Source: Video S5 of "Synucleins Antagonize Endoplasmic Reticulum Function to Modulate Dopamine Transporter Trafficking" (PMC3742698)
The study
The authors use human neuroblastoma SH-SY5Y cells to test whether alpha-, beta- and gamma-synuclein affect trafficking of the dopamine transporter, including transport through the secretory pathway.

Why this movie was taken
It shows the reporter used in their ER-to-Golgi transport assay. Live cells express tsVSVG-GFP (green), a GFP-tagged, temperature-sensitive viral membrane glycoprotein; green shows where this protein is. The caption mentions no synuclein and no separate organelle marker. Cells were kept at 40°C for 24 h after transfection; temperature was then lowered from 40°C to 32°C over 5 min, and the last 15 min were filmed at the lower temperature. Confocal, single optical section. Two image areas lie side by side; the caption does not explain them, and they are probably two fields under the same treatment. The printed clock runs from 00:00 to 20:30 (apparently min:s), about 5 s per frame if evenly spaced. Scale bar 10 µm.

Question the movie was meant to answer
Does the distribution of tsVSVG-GFP in the cells change when the temperature is lowered, and if so how and when?

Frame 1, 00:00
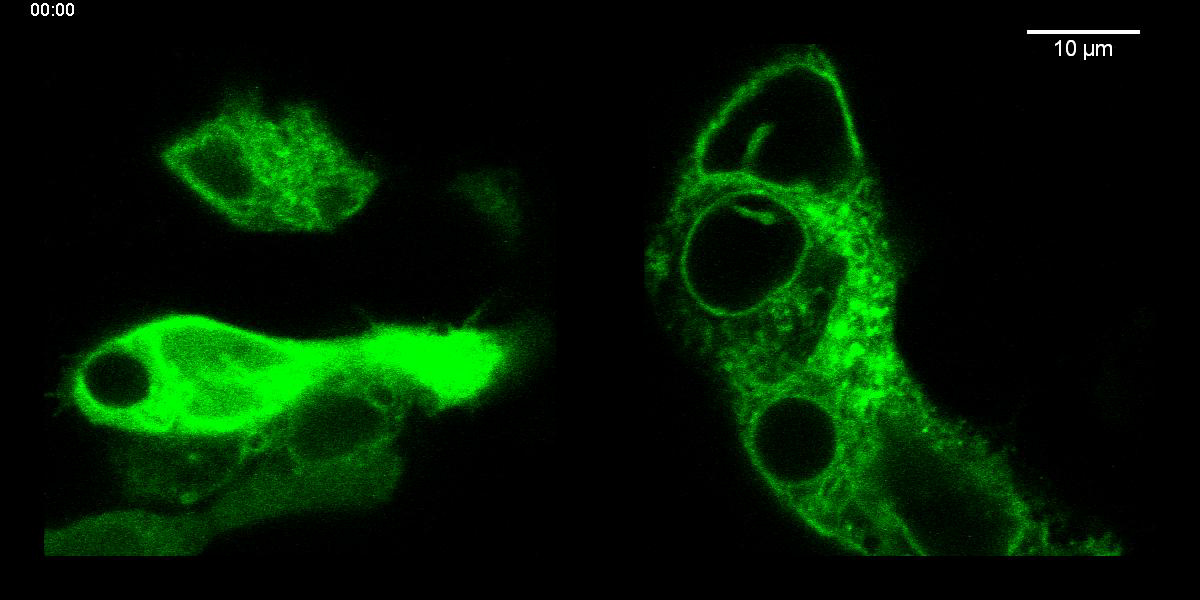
These neuroblastoma cells are holding tsVSVG-GFP, a membrane glycoprotein made on ER-bound ribosomes, at the start of the secretory pathway. From other work, its lumenal domain misfolds at 40°C, and ER quality control keeps it out of COPII vesicles. At 32°C it refolds and trimerises, then leaves through ER exit sites for the Golgi and later the plasma membrane. Cooling should therefore release a nearly synchronous wave of cargo, and the movie tests whether and when that happens.

The clock suggests cooling is only beginning, and the distribution fits ER retention. The reporter forms a mesh through the cytoplasm of the upper cell in one field, and outlines rounded dark compartments in the other. Some of these are probably nuclei ringed by the nuclear envelope, which is continuous with the ER; the short strands inside two of them could be envelope infoldings. Others may be vacuoles or swollen ER, perhaps from heat or overload with misfolded cargo.

No cell shows a clear, compact juxtanuclear Golgi. The coarse bright patches along one side of the large cell group could be dense ER or some escaped cargo; without an organelle marker I can't tell. Expression varies widely, and the brightest cell is saturated, with labelled thin protrusions, so it will report redistribution poorly.

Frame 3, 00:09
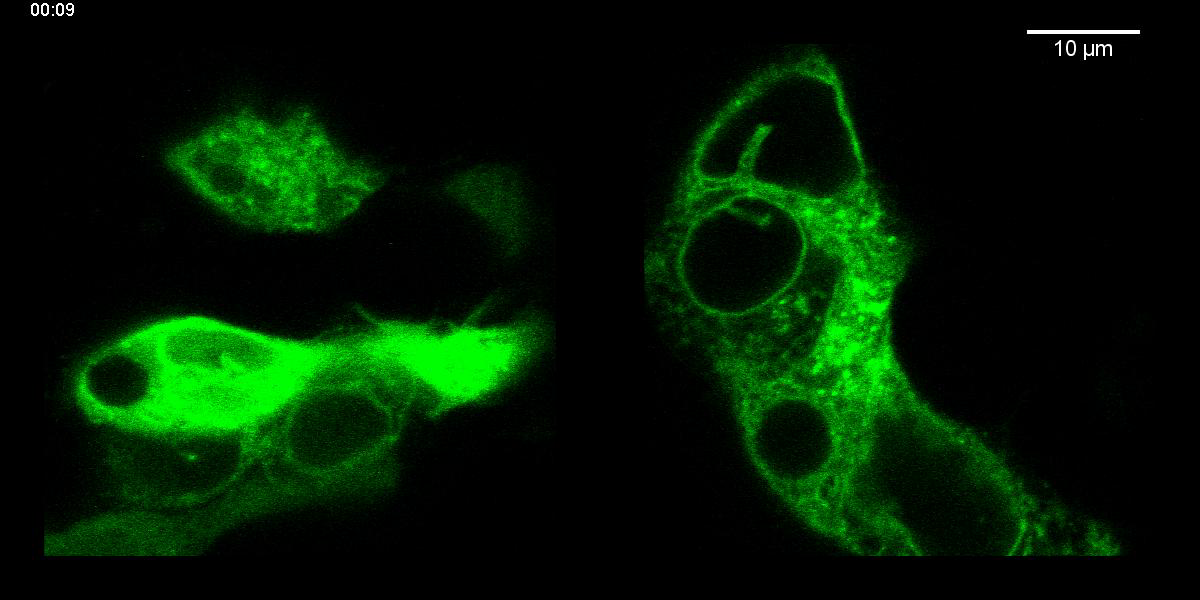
The reporter still appears to be held in the ER: nine seconds into the recording, no cell has gathered tsVSVG-GFP into a juxtanuclear Golgi or cleared it from its reticular mesh. That fits the biology, since the protein must refold, trimerise and be packaged into COPII vesicles, which in other cells takes minutes.

What differs is mostly which slice of each cell is in view. Cells in both fields change together within seconds, probably because cooling shifts the focal plane, so the more granular look of the upper cell and the altered coarse patches in the large group can't yet be read as cargo collecting at exit sites.

The new plane does help with anatomy. The strand in the uppermost compartment now joins its rim, and a short strand appears inside the paler oval of the brightest cell, probably its nucleus. Both support envelope infoldings carrying ER-continuous membrane. That cell's separate, darker round compartment is then more likely a vacuole.

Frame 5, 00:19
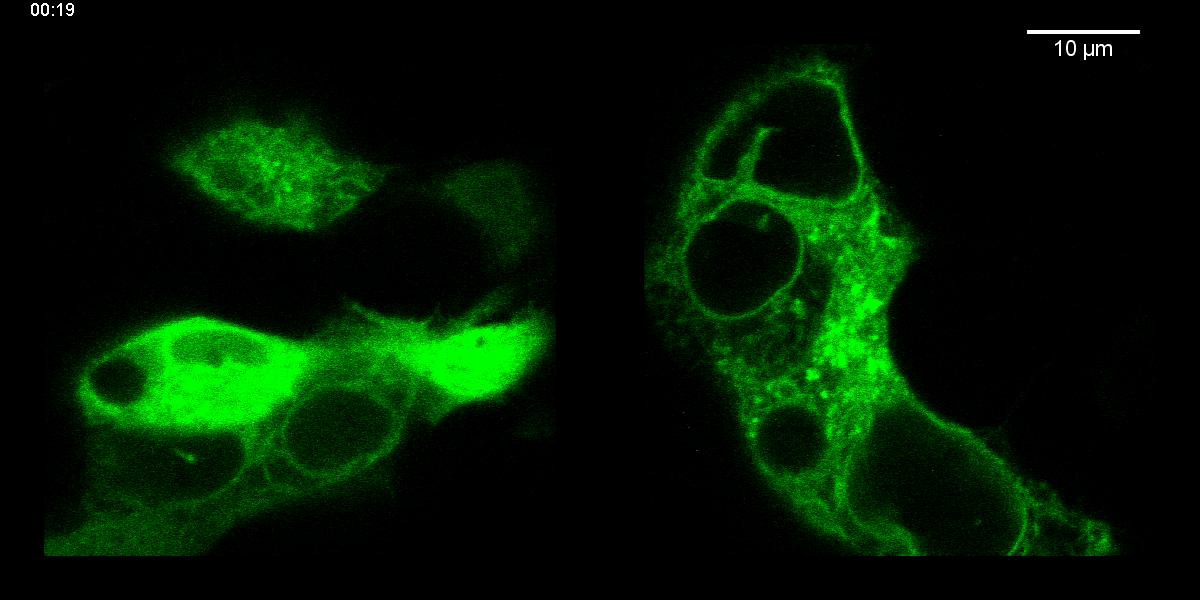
The cells are still holding tsVSVG-GFP in the ER: no cell has formed a compact juxtanuclear Golgi or dimmed its nuclear rims, as expected 19 seconds into cooling if refolding and COPII packaging take minutes.

The optical plane is still moving through the cells, which better explains these changes than transport does. The large compartment at the lower end of the group was a haze with a partial rim and now has a thin, nearly continuous one, so it is probably a nucleus cut nearer its middle, with the reporter in its envelope. The strand in the second compartment has shortened to a spot, while a dot inside a dim cell's probable nucleus has lengthened into a rod. Both fit envelope folds or tubules crossed at different depths.

The coarse patches persist on the same side of the group through these planes, so they have real depth, but whether they are dense ER or escaped cargo remains open.

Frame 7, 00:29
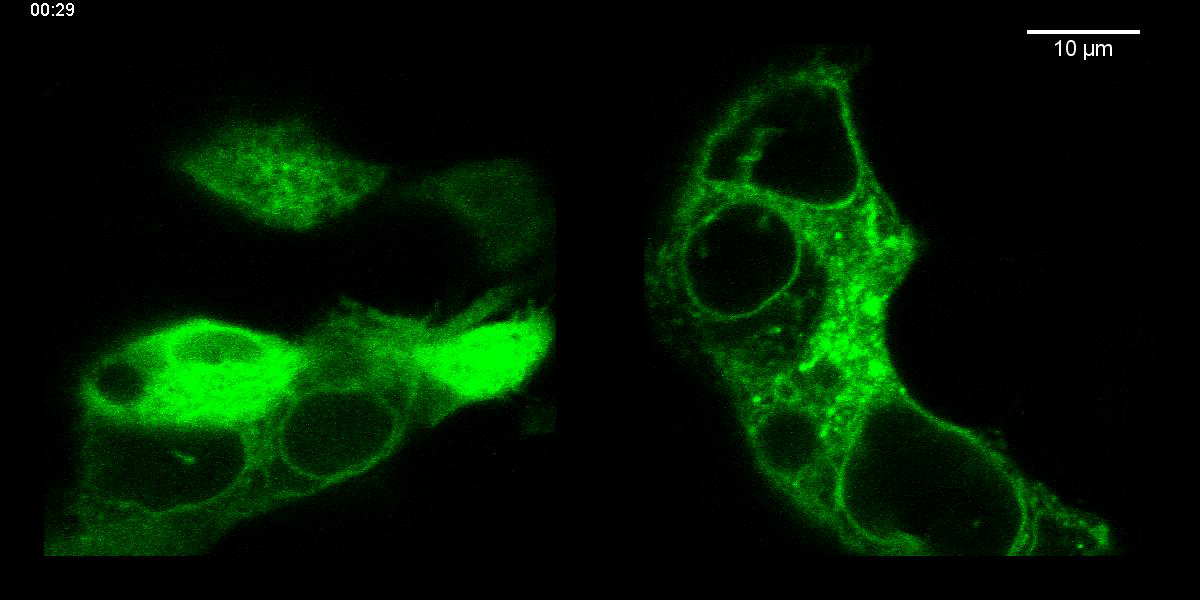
The cells still hold tsVSVG-GFP in the ER: the reticular mesh and nuclear rims keep their label and no cell has built a compact juxtanuclear Golgi. Half a minute into the recording, that fits the minutes needed for refolding and export.

The focal plane keeps shifting: the protrusions beside the second saturated cell broaden and lengthen while the brightest cell's probable vacuole shrinks and blurs, as if cut nearer its end. The direction of the shift can't be told from these frames. Reporter in these protrusions could be peripheral ER or, in such strong expressers, some that leaked to the surface at 40°C.

In the large group, small labelled rings come into view beside the lower small compartment. They are probably vacuoles or swollen ER, supporting the idea that not every dark compartment is a nucleus. A second spot inside the second compartment's rim fits another envelope fold. The coarse patches look more beaded, but the moving plane prevents reading this as cargo gathering at exit sites.

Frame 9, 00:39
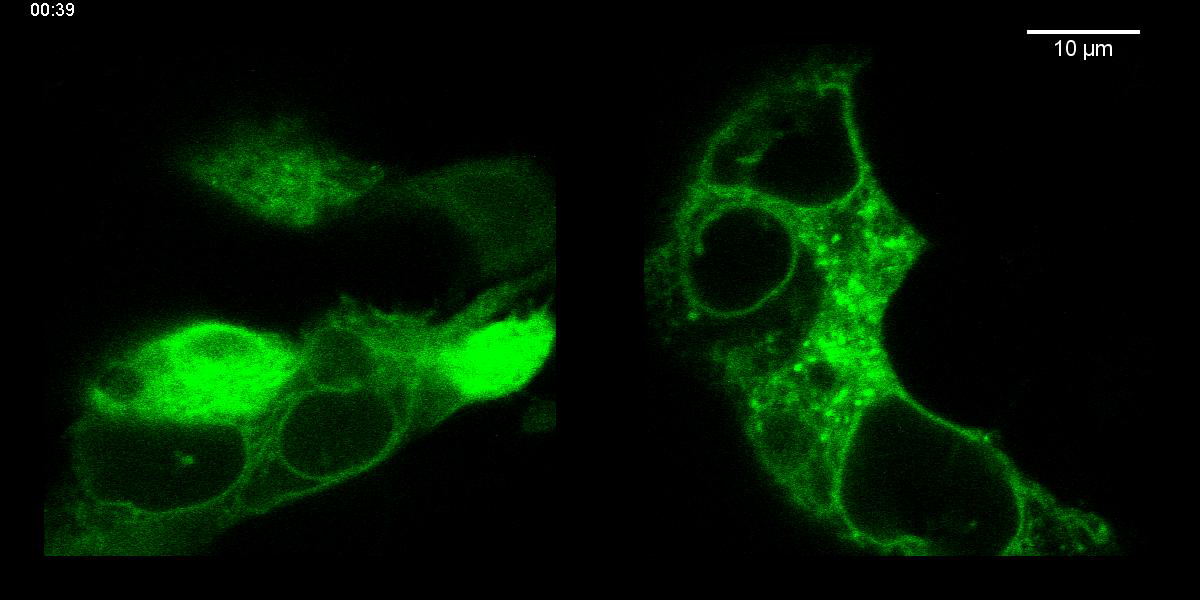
The cells are still holding tsVSVG-GFP in the ER 39 seconds in: nuclear rims and cytoplasmic mesh keep their label, and no cell has built a compact juxtanuclear Golgi.

Most of the change again comes from the slice. A dark compartment with a faint labelled rim emerges between the two saturated cells, probably another nucleus within its envelope. The upper cell fades at its margins while its dim neighbour broadens, and a small compartment in the large group fills with haze. The upper cell's shrinking profile would fit a plane leaving a spread cell base, but the direction is still unresolved.

In the large group, the coarse patches now resolve into more separate, rounded spots scattered through the cytoplasm. Such spots could be ER exit sites or ER-Golgi intermediates already loaded with some cargo, or dense bits of ER. Because they sharpen as the plane shifts, they don't yet show that cooling has started export.

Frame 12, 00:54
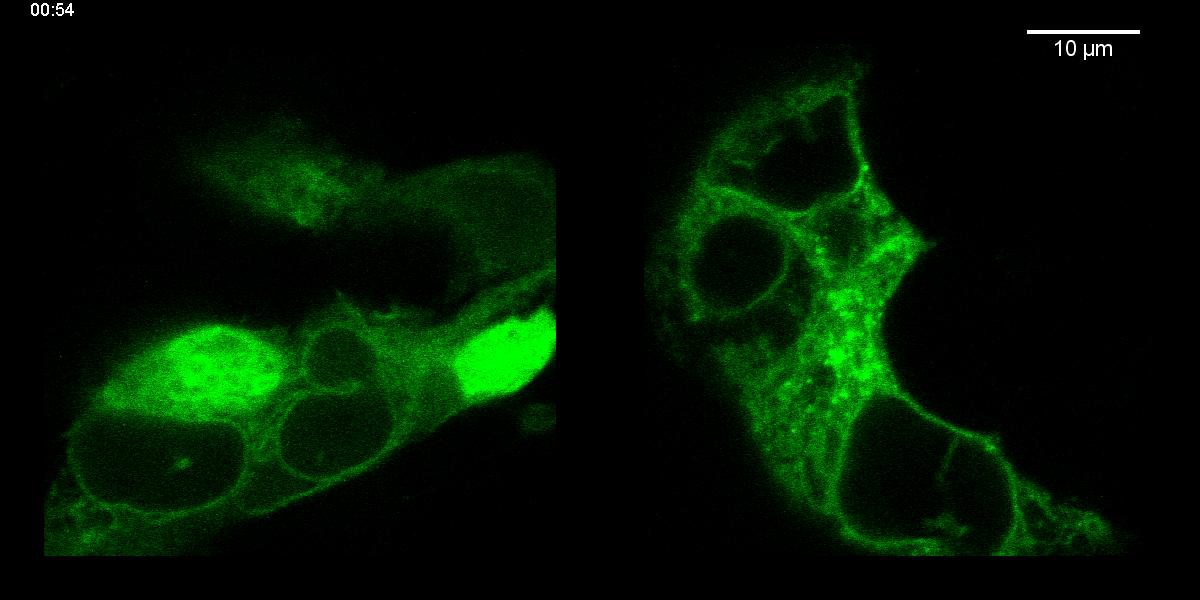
The cells are still holding tsVSVG-GFP in the ER at 54 seconds: nuclear rims and cytoplasmic mesh stay labelled, and no compact juxtanuclear Golgi has formed. In the large group, the rounded spots become less distinct while fine strands of probable ER emerge in the lower cytoplasm. Loaded exit sites would be expected to persist or brighten as export began, so the fading weakens that reading, although spots may simply have left the plane.

The slice is still drifting. The upper cell dims steadily, while the brightest cell loses its vacuole and much of its flank, leaving a smaller, rounder profile with a perforated mesh. This fits a plane rising through domed cells.

The compartment between the saturated cells gains a clear rim, as expected of a nuclear envelope cut nearer its middle. A long strand and a branched patch appear inside the large lower compartment, probably deep envelope folds carrying ER-continuous membrane.

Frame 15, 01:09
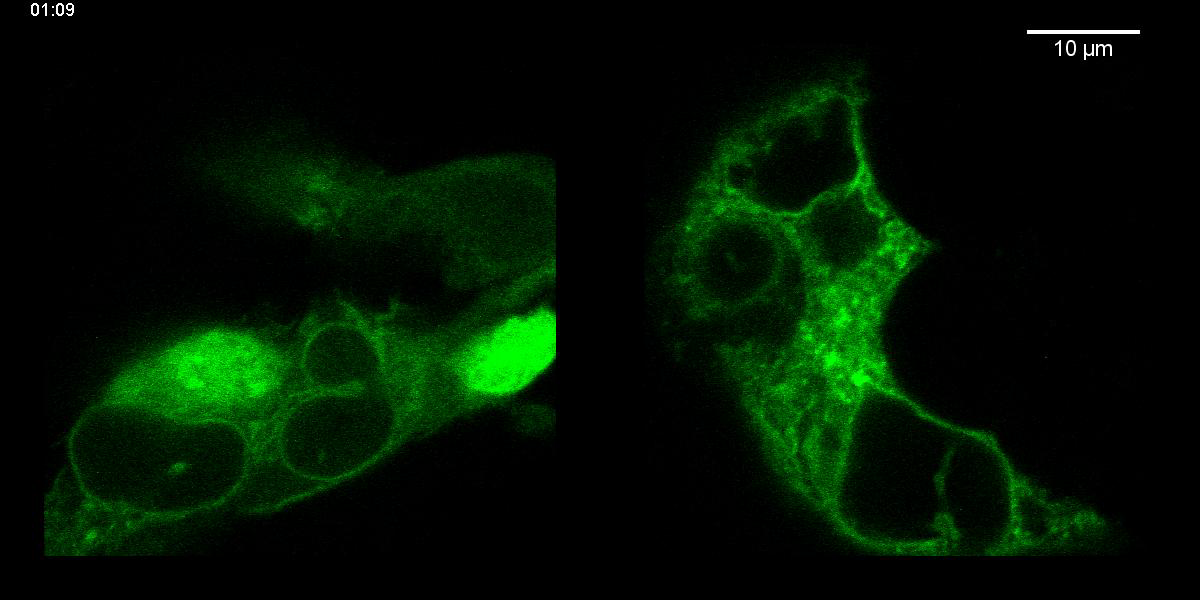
The cells are still holding tsVSVG-GFP in the ER at 1:09: the reporter keeps outlining nuclear rims and the cytoplasmic mesh, and no cell has built a compact juxtanuclear Golgi. In the large group, the fine spots give way to coarser, interconnected patches along the same side. This could be cargo starting to cluster, but dense ER met at another depth explains it as well.

The slice keeps climbing through the cells, as the upper cell fades further and the second compartment narrows behind a blurred rim, like a nucleus cut near its cap. The nucleus between the saturated cells instead gains a crisp, nearly complete envelope, so nuclei sit at different heights. The uneven dimming argues against bleaching as the main cause.

The strand in the large lower compartment lengthens steadily until it joins the basal patch, nearly partitioning the space. My envelope-fold reading still holds, but a lobed nucleus or two abutting compartments is now equally plausible.

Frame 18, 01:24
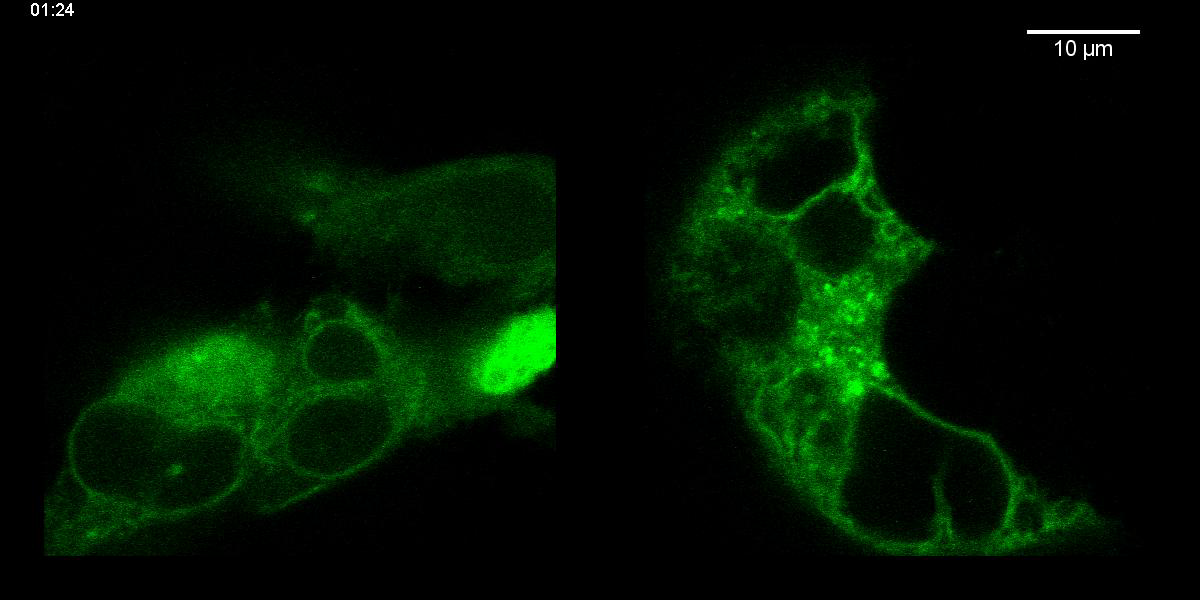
The cells still keep most tsVSVG-GFP in the ER at 1:24, with labelled nuclear rims and mesh and no compact Golgi. In the large group, the coarse patches separate into rounded, bright spots between the compartments. This is what cargo gathering at exit sites or ER-Golgi intermediates would look like, but similar spots came and went with depth earlier, so only persistence at a steady plane would show that export has begun.

The slice is still climbing. The second compartment loses its rim and spot beneath a lacy mesh, as expected when the plane reaches ER over the cap of a nucleus, and the brightest cell dims. The small compartment beside it clears of haze and gains a rim, while small labelled rings sharpen nearby, probably vacuoles or swollen ER bounded by reporter-bearing membrane.

The strand in the large lower compartment shortens to a basal spur with a free tip, which favours an infolding over my alternative of two abutting compartments.

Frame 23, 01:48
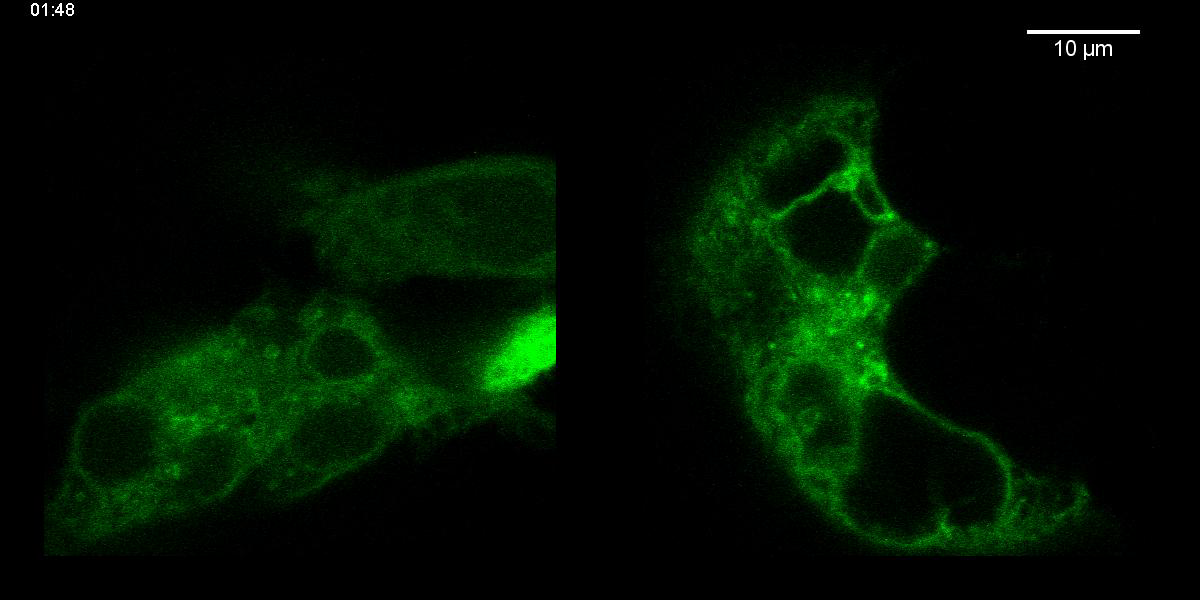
The cells still hold most tsVSVG-GFP in the ER at 1:48, with mesh and nuclear rims labelled and no compact Golgi. In the large group, the bright spots between the compartments blur into a patchy network with only a few left. Cargo collecting for export should have persisted or brightened, so the 1:24 cluster now looks more like ER seen at one depth, though spots may simply have left the plane.

The slice keeps climbing. The brightest cell fades to a mesh no brighter than its neighbours, while the saturated cell at the edge stays bright. That cell started above the detector's ceiling, so it cannot rule out some bleaching. Beneath the fading cell, a notched compartment gradually splits into two, with reporter-bearing cytoplasm between them at its former inner spot. That is probably a lobed nucleus cut above where its lobes join. In the large group, the infolding shrinks to a stub, and a haze-filled, rimmed compartment, probably a vacuole or swollen ER, replaces the small rings near its pointed corner.

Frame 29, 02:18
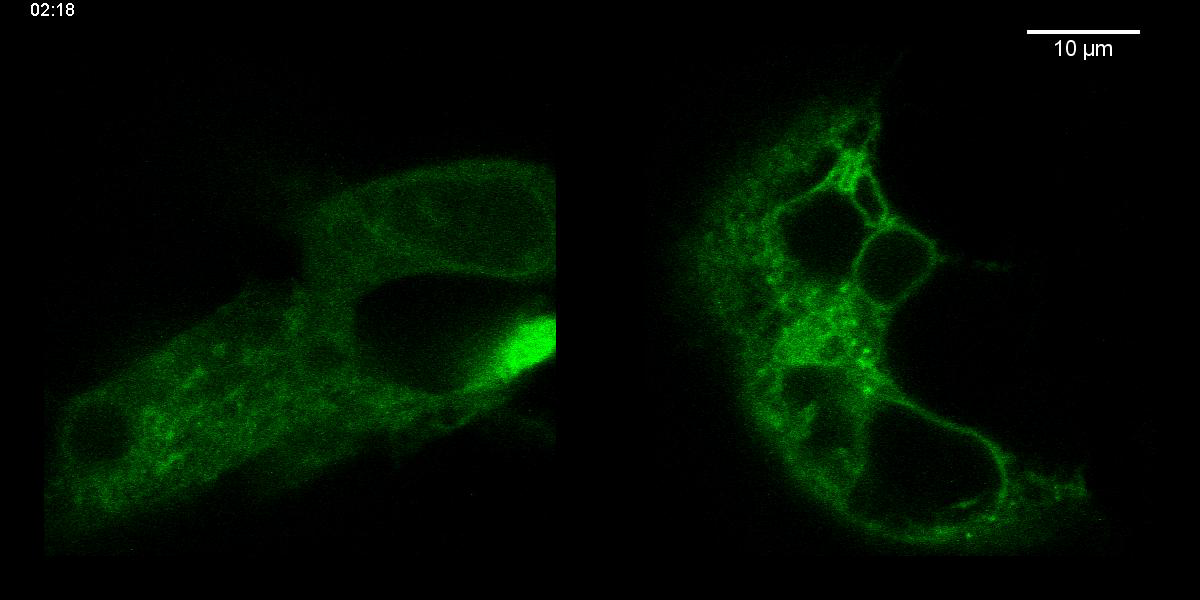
The cells still hold most tsVSVG-GFP in the ER at 2:18: mesh and envelopes stay labelled and no Golgi has condensed. In the large group, several compact spots stand out between the compartments and beneath the large lower one over the last few frames. They could be cargo entering exit sites or ER-Golgi intermediates, but with the depth still changing this is only a candidate for early export.

The rising slice explains the rest. The nucleus between the saturated cells shrinks steadily and vanishes under ER mesh, and the two profiles below it fade too, as expected over nuclear caps. The original upper cell has now left the slice, and its dim neighbour takes its place as the upper cell. It reveals a faint, large oval envelope with a strand inside, so its nucleus sits higher. In the large group, the haze-filled compartment clears behind a crisp rim, so the haze was probably membrane near its wall. The basal stub becomes a detached strand, fitting a curved infolding cut away from its base.

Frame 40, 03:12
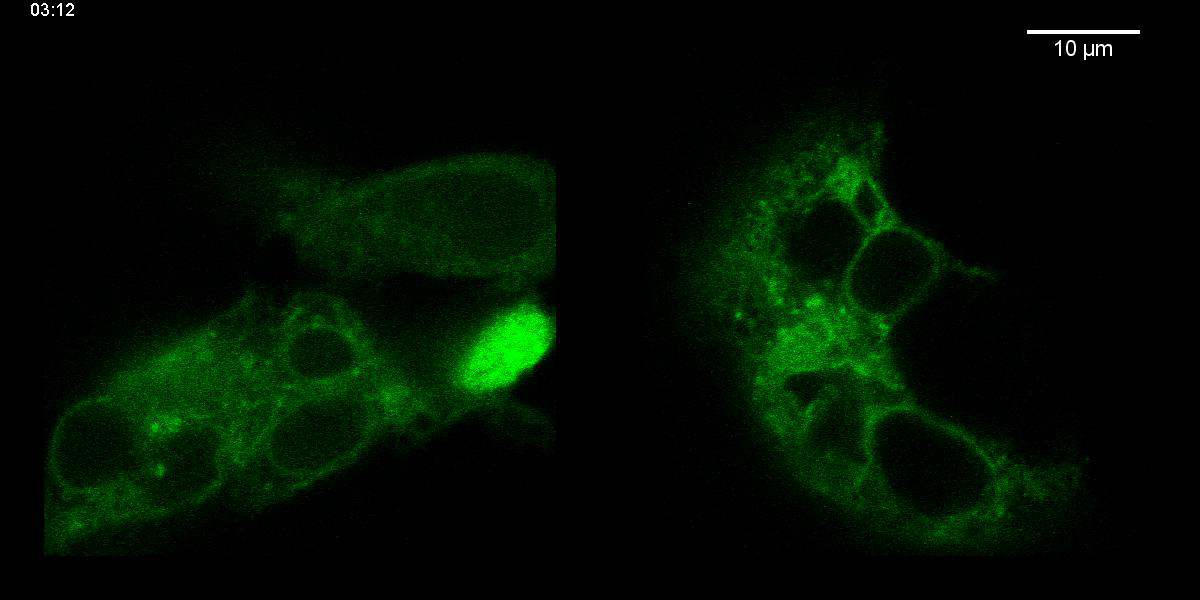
The cells still hold most tsVSVG-GFP in the ER at 3:12, with nuclear rims and mesh labelled and no assembled Golgi. The best export candidate is now in the formerly brightest cell's area, where patches between two leftmost nuclear profiles tighten into a few compact juxtanuclear spots that last from about 2:38. They could be cargo reaching ER-Golgi intermediates or early Golgi, but similar patches lay there at 1:43–1:53, when the slice was at much the same depth. In the large group, the spots beneath the lower compartment disappear and others show elsewhere, weakening my 2:18 candidate.

In the lower cells' field the plane has reversed since about 2:23. Four probable nuclei with labelled envelopes emerge or enlarge, the edge cell broadens, and the upper cell loses its inner strand, returning to its appearance before 2:00. The large group does not reverse. Its lower compartment keeps narrowing to a smooth oval and its detached strand vanishes, as a slice continuing in the same direction would produce. The two fields therefore differ in focus as well as place.

